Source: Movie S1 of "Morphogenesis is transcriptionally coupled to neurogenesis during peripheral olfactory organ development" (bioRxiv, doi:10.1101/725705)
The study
The authors film early olfactory neurons and their progenitors (together called EON) in living zebrafish embryos, and ask whether Neurog1, a transcription factor needed for neurogenesis there, also has a role in shaping the organ. They compare control and mutant embryos.

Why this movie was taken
It is the control reference for the whole EON population. The embryo carries Tg(-8.4neurog1:gfp); green marks cells in which the neurog1 regulatory sequence drives GFP, used as a short-term lineage label for EON. Not every green cell need be EON. Single panel; confocal stacks of the anterior neural plate and flanking non-neural ectoderm, embryo mounted in agarose. Filmed from 12 to 27 hours post-fertilisation, one stack every 7 min; the printed clock runs from 0:00:00 to 14:46:26 (h:min:s). Scale bar 40 µm. The orientation of the view is not stated for this movie.

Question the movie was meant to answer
How do the GFP-labelled cells on the two sides of the head move, and how does the arrangement of the labelled population change, if at all, over this period?

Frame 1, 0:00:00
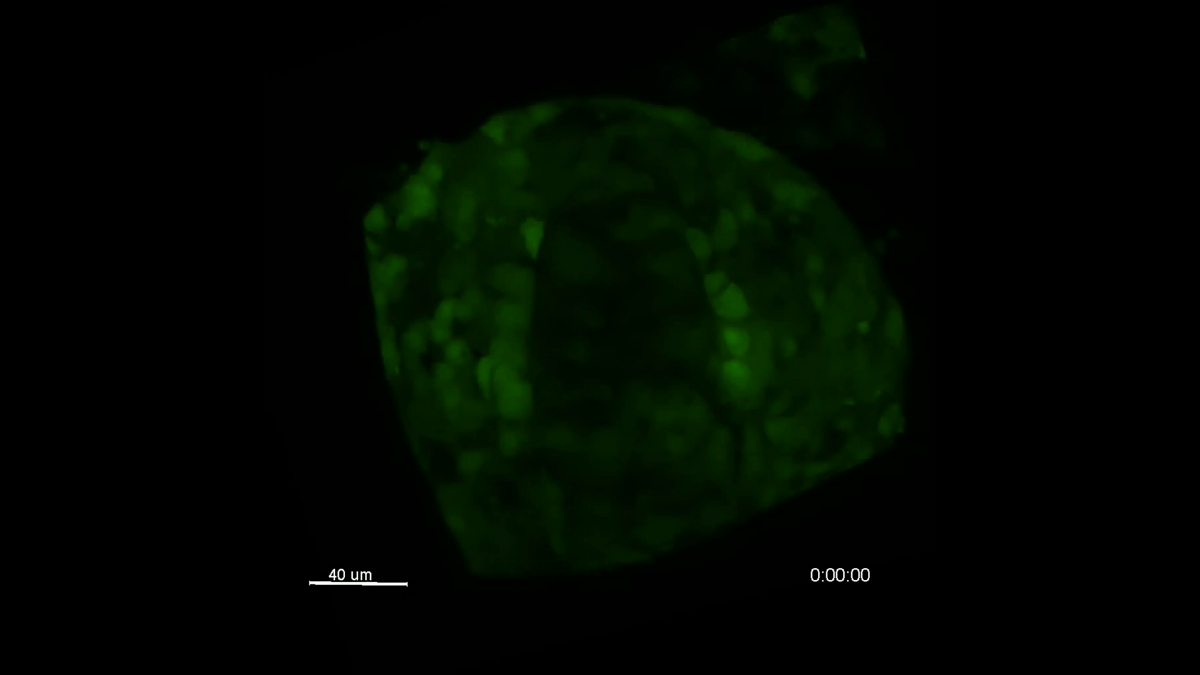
The zebrafish olfactory organs arise from bilateral placodal fields in the ectoderm bordering the anterior neural plate. Progenitors there switch on Neurog1, a bHLH transcription factor that commits them to a neuronal fate, and give rise to early olfactory neurons. In other work, these cells gather into compact placodes by moving, with neither division nor death needed for the final shape, and Cxcl12a/Cxcr4b signalling is required for them to coalesce [PMC5561127]. Because GFP outlasts the brief expression of neurog1, the reporter lets this control embryo show the normal path of the population, against which mutants can be judged.

At 12 hpf the progenitors are still spread out. Labelled cells form two elongated strips, each roughly 75-80 µm long and only one to a few cells wide, facing each other across a nearly unlabelled territory about 70 µm wide that is probably the anterior neural plate. Anterior lies toward the rounded front of the head. Many strip cells are rounded or polygonal and lie side by side, and neither side has yet formed a compact cluster. GFP is modest and uneven between neighbours, probably because cells began expressing the reporter at different times. EON need not yet be bright: some may lie unmarked beyond both ends of the strips. Scattered labelled cells farther out may be other neurog1 lineages, such as trigeminal precursors, or EON yet to join; only following them can tell. One frame cannot show movement.

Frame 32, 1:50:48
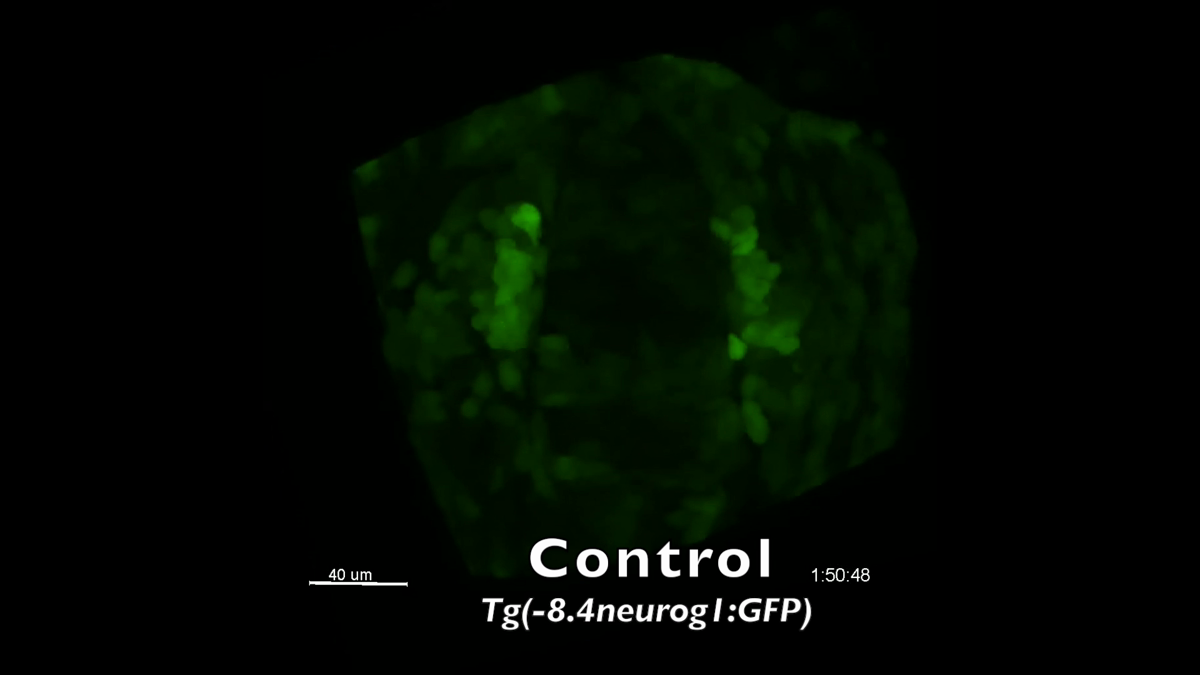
The placodal progenitors are beginning to condense on each side of the neural plate, and the early movement is greatest at the posterior end. The compact part of the left strip shortens from about 75 to 55-60 µm and thickens to several cells across, mostly because cells in its posterior half draw forward, while the anterior end, marked by an early bright cell, shifts less. The whole field, skin included, drifts forward by roughly 12-15 µm in the first 75 minutes or so, so only the difference between the two ends, on the order of 10 µm, can count as condensation. The right strip shortens less and becomes irregular, with cells bulging laterally and a few labelled cells lagging beyond its posterior end; one or more left cells lag in the same way.

The strips stay about 75 µm apart, so compaction runs along each strip and not toward the midline. This fits gathering by migration, with Cxcl12/Cxcr4 guidance a likely but untested contributor here.

GFP rises in both groups, probably as reporter accumulates in committed progenitors. Newly detectable cells could therefore account for some of the thickening. Faint, transversely elongated cells in the neural plate are probably not EON.

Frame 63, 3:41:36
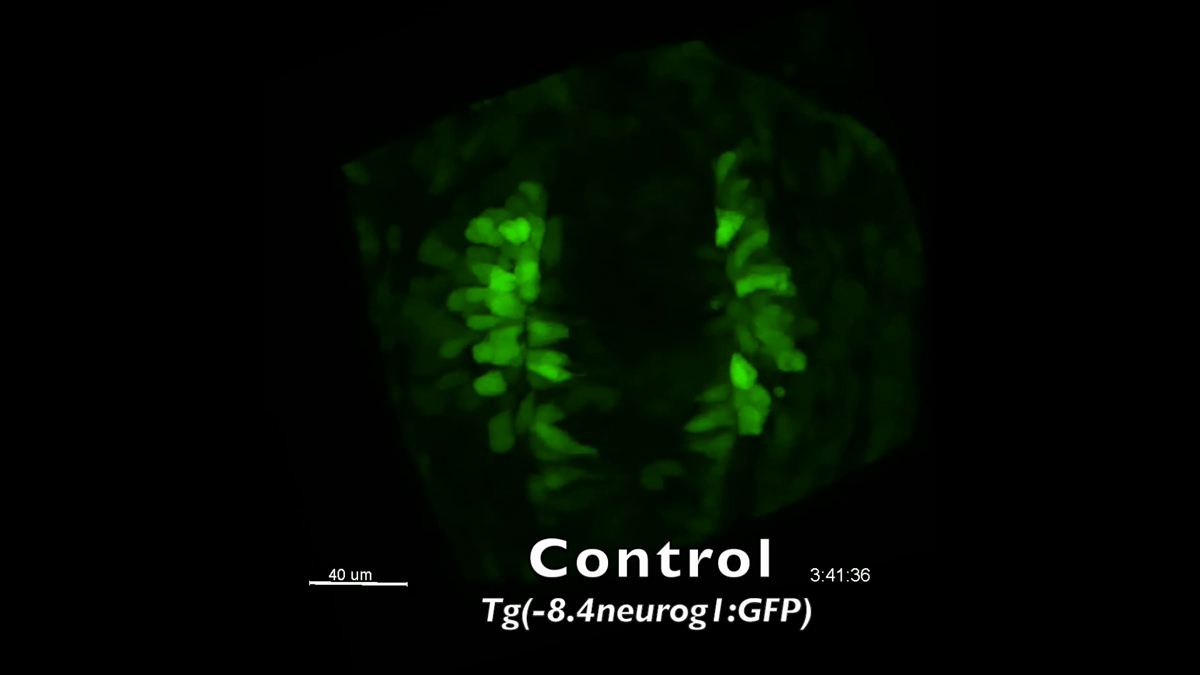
The placodal groups gain GFP and change shape, probably as more progenitors commit and become epithelial, and posterior cells keep drawing in even though neither group gets shorter. The left group loosens into separately visible cells and spans about 105-110 µm again, because dim cells beyond its ends brighten. One of these, a slender cell lying along the neural boundary behind the left group, advances about 14 µm toward it between 2:15 and 3:41 and becomes plumper, while the nearby skin hardly shifts. Posterior convergence therefore continues, hidden by the late onset of GFP. The left group also broadens laterally, where many cells now lie elongated across the strip. The right group stays long and irregular, and its posterior cells brighten almost in place. The bright cell near the anterior end of the left strip shifts little, and the strips remain about 75-80 µm apart. A small round body beside the right posterior cells could be a fragment of a dying cell.

A second population emerges medial to a sharp, dark boundary. The faint transverse cells in the neural territory brighten in place from soon after 2:00 and become wedge-shaped, broad at the boundary and tapering toward the midline. That is the shape expected of neuroepithelial cells with an apical process, so they are probably early forebrain neurons or their progenitors. No cell visibly crosses the boundary, which supports excluding them from EON.

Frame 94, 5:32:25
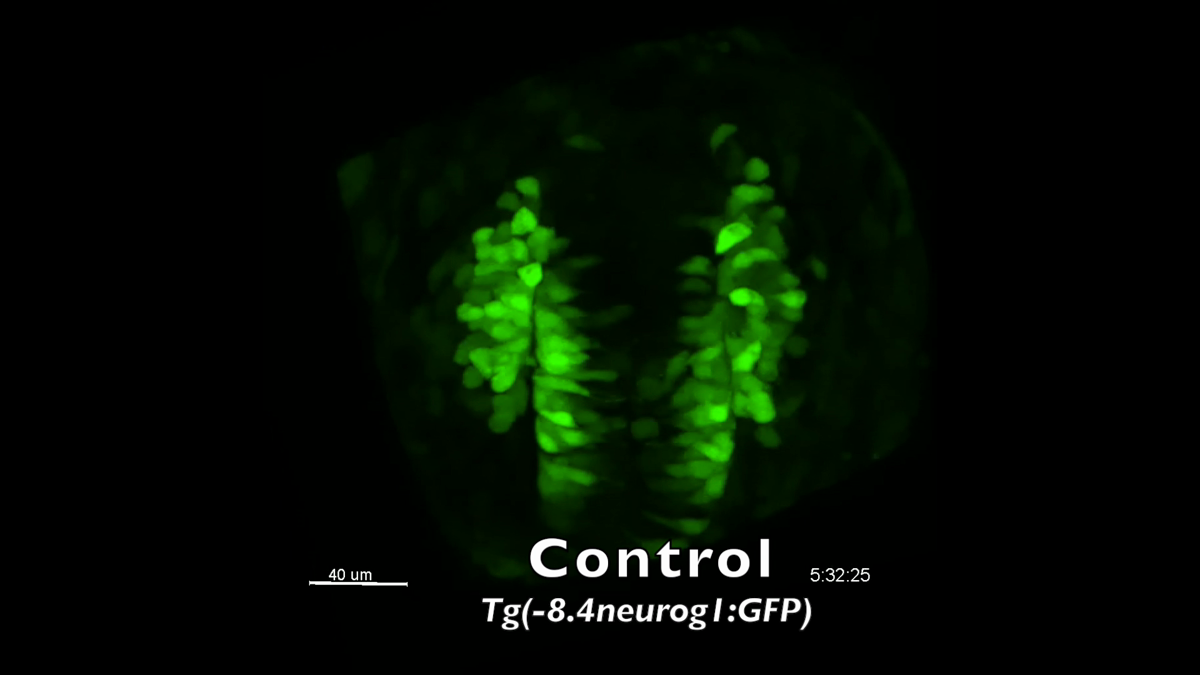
The placodal groups are slowly tightening from both ends as neurogenesis spreads through the neighbouring neural tissue. On the left, posterior cells draw in and fill gaps, so the loose cells become a denser cluster, though its total length stays just over 100 µm. On the right, two bright cells that can be followed come about 10 µm closer: the one nearer the posterior, brain-rich end moves forward and the anterior one moves back, each by about 5-6 µm. Skin beside the right group drifts slightly backward at the same time, so the posterior cell is moving against the local drift, while part of the anterior cell's shift could be passive. This is modest convergence along the strip. Newly bright cells at the anterior end keep the groups long, so GFP onset partly masks compaction.

The larger change is medial to the boundary. Wedge-shaped cells brighten progressively along it on both sides, as expected if neural cells switch on the reporter in place rather than EON moving in. Thin tapers reaching toward the midline strengthen the neuroepithelial reading. A faint rounded cell there could be dividing apically, but no division is resolved. The boundary stays sharp, with no visible mixing.

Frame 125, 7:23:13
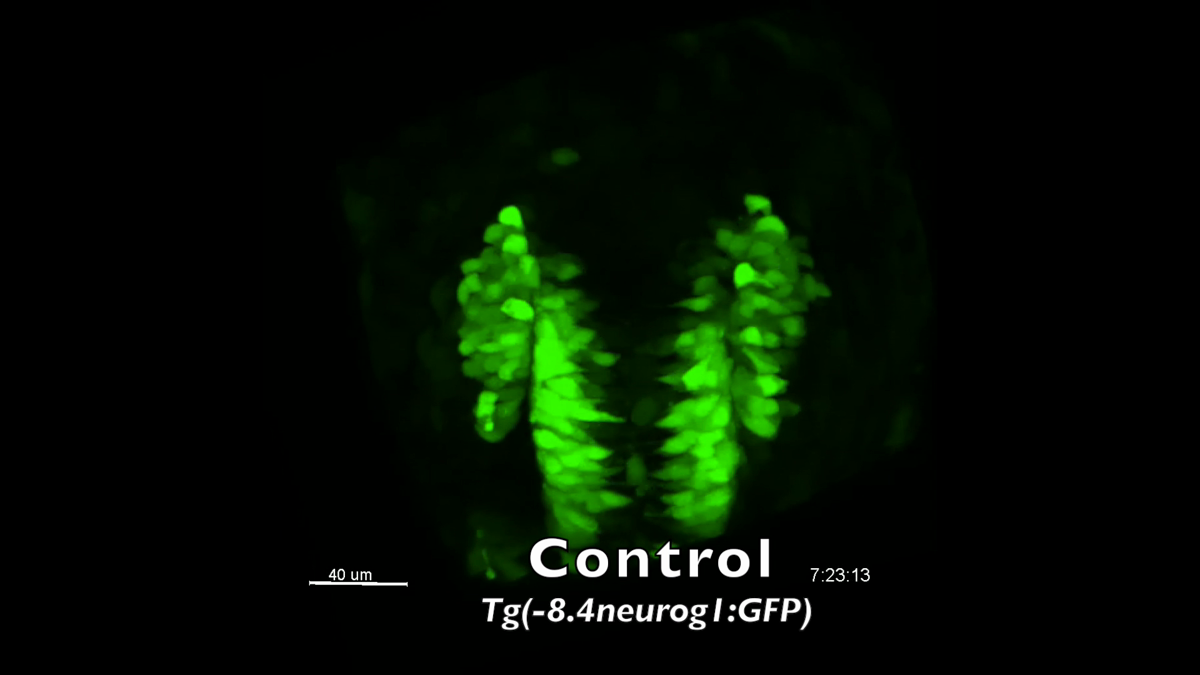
The placodal groups now condense clearly, and the balance shifts to the anterior end. Anterior cells travel backward toward the main group, while the posterior ends barely move, so drift alone cannot explain it. The right group shortens from about 125-130 to 100 µm as its anterior stragglers close up and join; the left shortens by about 10 µm. On the right, bright cells in the anterior half travel about 15 µm backward, while a bright cell nearer the posterior end moves only about 9 µm and shifts laterally by a similar amount. The bright left cell next to the boundary also moves back and elongates across the strip. This graded motion looks like migration along the strip, with shape change, not convergence on the midline.

In the left group, one or more cells near the posterior end break into bright round fragments by 5:50; these dwindle over the next hour. A ring-like body appears within the cluster at about 7:00, and another cell near the posterior tip is fragmenting by 7:23. Apoptosis and clearance are likely, whether developmental or imaging-induced.

Medially, the neuroepithelial bands brighten and fill, and the boundary still shows no crossing.

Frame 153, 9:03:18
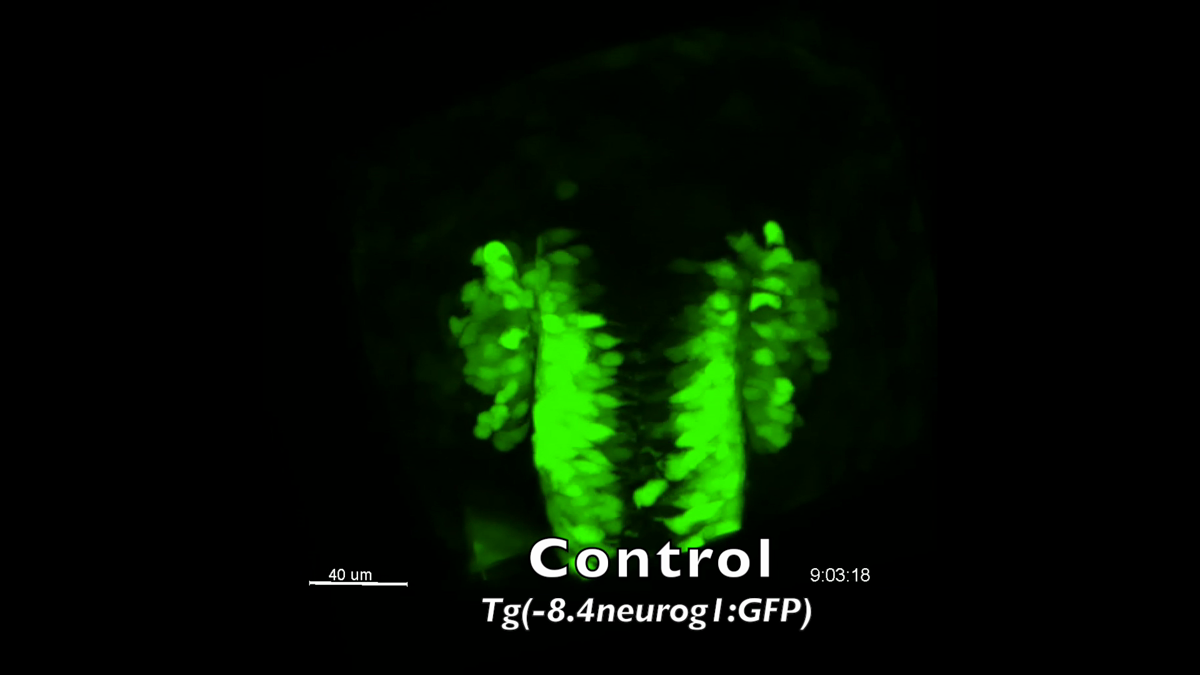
The placodes keep condensing, and at about 21 hpf they are shorter, broader ovals rather than strips. Cells at the anterior end move back roughly 12-15 µm on both sides, while the posterior ends shift only about 3-5 µm. The left group shortens from about 96 to 85 µm and the right by about 5 µm. An isolated faint cell ahead of the brain moves a similar distance, so the surrounding tissue may carry some cells along. The right group also shifts outward with the widening neural territory, by up to about 10 µm, again not toward the midline. In other embryos a lateral movement away from the brain follows convergence and also shapes the organ [PMC5561127].

At the left posterior end, more bright fragments appear at the lateral edge and are gone by about 8:30, supporting ongoing cell death and clearance.

GFP-positive neural cells now form nearly continuous bands, densest next to the boundary, where newborn neurons probably accumulate basally. Fine processes reach the midline. One midline cell brightens and changes shape, but its identity is uncertain. No cell visibly crosses the boundary.

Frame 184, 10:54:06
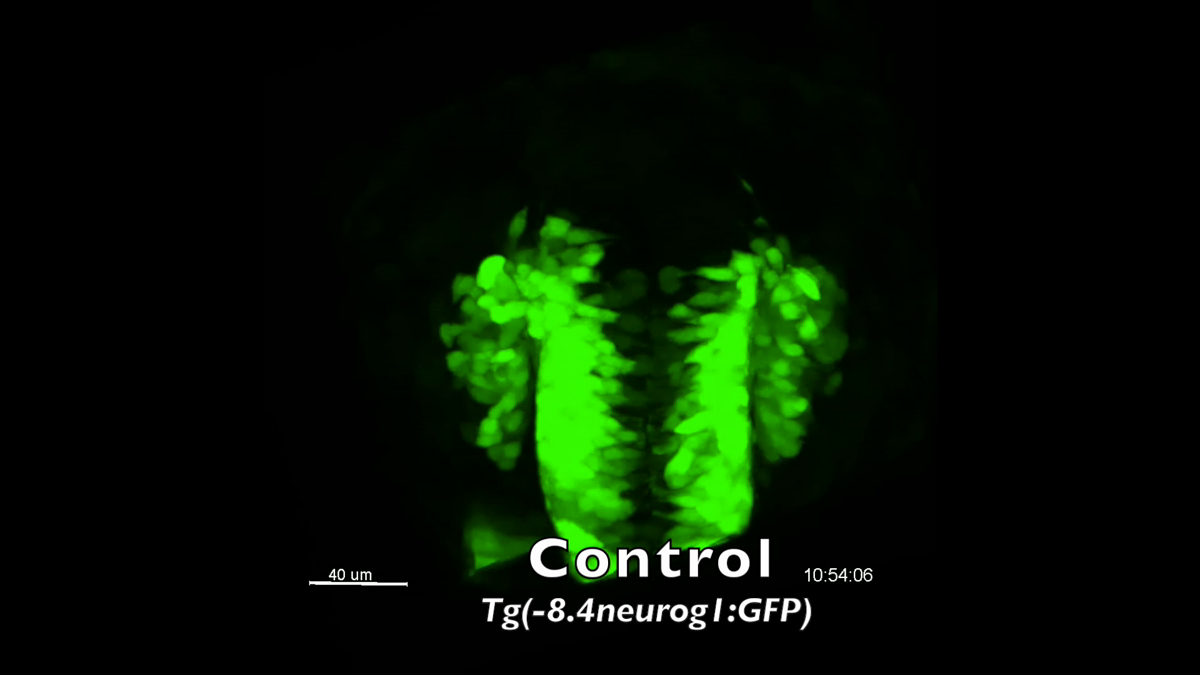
The placodes are now mostly taking in their last anterior stragglers rather than shortening as wholes. On the right, the bright anterior cell travels about 25 µm, back along the strip and laterally, into the cluster, while the posterior end shifts only about 4 µm. The group shortens modestly to roughly 90 µm. The left group stays about 85-90 µm long, with both ends shifting 6-8 µm the same way, so drift or tissue growth probably explains its movement. Both placodes grow wider away from the brain.

Slender cells or processes appear ahead of both placodes. The right one gains a bright tip by about 10:30 and reaches forward like a growth cone, though its cell body is not resolved.

The brain bands fill further. The bright midline cell, lobed until about 10:18, rejoins the right band by 10:36, fitting basal return of a neuroepithelial cell or its daughters. Farther forward, one faint elongated midline cell is followed by two round cells on opposite sides, suggesting a midline division, though separation was not seen.

At the anterior ends, especially on the left, labelled cells now obscure the dark boundary. This may be overlap in projection; crossing is not shown.

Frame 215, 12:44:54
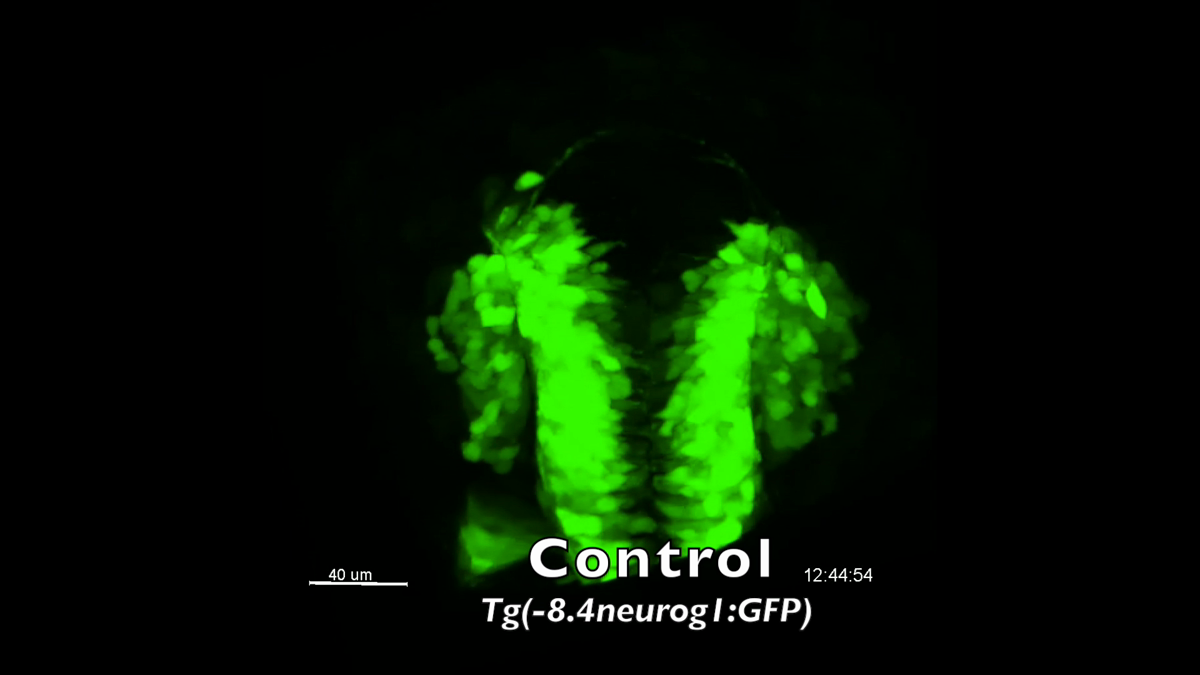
The olfactory groups have mostly finished condensing, and axon outgrowth is under way at the front of the head. Both placodes stay about 90 µm long but broaden laterally by some 5-8 µm. The bright right-hand cell moves only about 8 µm and becomes spindle-shaped, perhaps while differentiating.

The process ahead of the right placode now looks like an axon. Its bright tip follows an arc around the front of the brain at roughly 50 µm/h, a plausible growth-cone speed, crosses the midline at about 11:50-12:00 and leaves a thin thread. A fainter thread rises from the left, and the tip reaches it by about 12:25, so the arc briefly looks continuous. These may be early forebrain commissural axons: neurons of the telencephalic dorsorostral cluster begin extending axons between 20 and 24 hpf and build the anterior commissure [PMC6372587]. Their cell bodies are unresolved, so neither a forebrain nor a placodal origin is proven. A slender left cell moves about 18 µm away from the cluster along this arc, fastest at the end, perhaps a migrating neuron.

In the brain, a midline cell rounds up, then disappears into the tissue by 12:09, as in apical mitosis. The two forward round cells become opposed wedges, strengthening the midline-division reading. Bands and placodes overlap at their anterior ends, but crossing remains undemonstrated.

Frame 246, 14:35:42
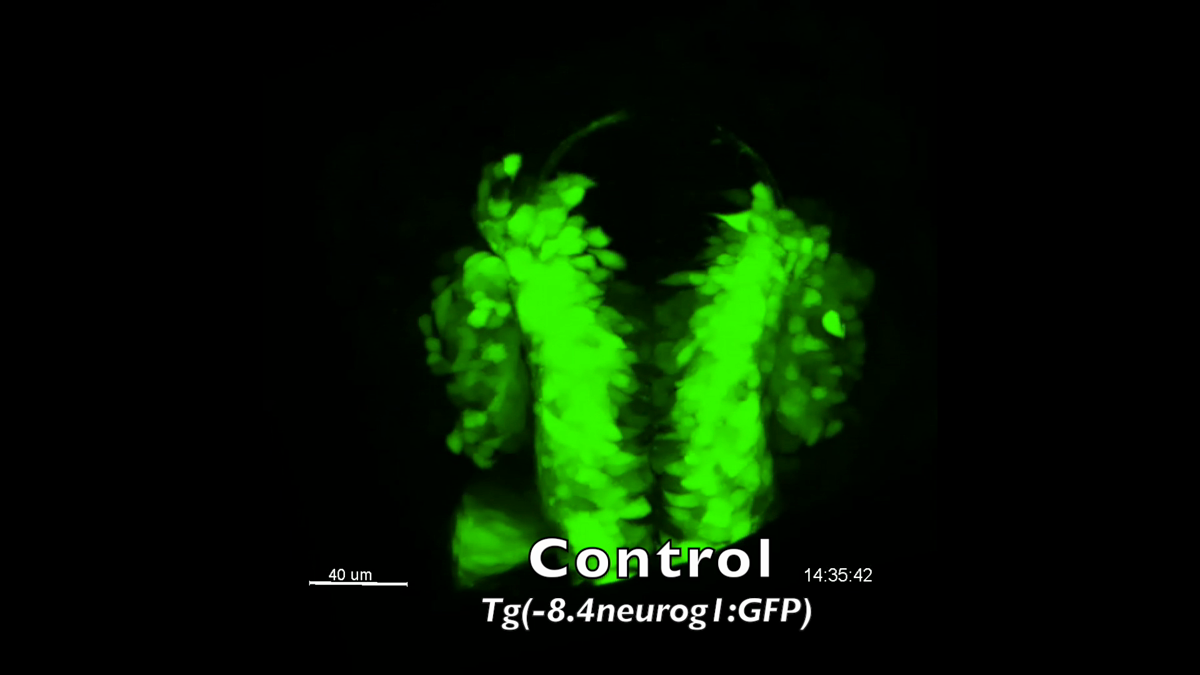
The olfactory groups now hold their assembled form at about 27 hpf, while wiring and neurogenesis at the front of the forebrain continue. Both placodes remain compact ovals roughly 90 µm long. Individual cells still rearrange: the bright right-hand cell moves about 12 µm deeper into its group and changes from a spindle to a rounded, then teardrop shape, without a visible division. Placodal GFP falls by only about a tenth on the left and stays level on the right, so there is no clear sign yet that the reporter is being lost.

The left side of the arc around the brain thickens strongly, probably as later axons follow the first. The right side stays a thin strand and shows a short branch pointing toward the midline. The middle of the arc becomes faint after about 13:15. A tip was seen to cross, but a lasting commissure and the source of its axons remain unproven. The slender left cell turns outward and stops advancing along the arc, which weakens my suggestion that it was migrating along it.

The forward brain bands extend, by about 12 µm on the left and 6 µm on the right at a fixed brightness level, and fill with distinct tapering cells. One left cell shows a thin process toward the midline that is gone by 14:17, consistent with neuroepithelial remodelling. The boundary stays visible farther back; overlap in front still does not demonstrate crossing.

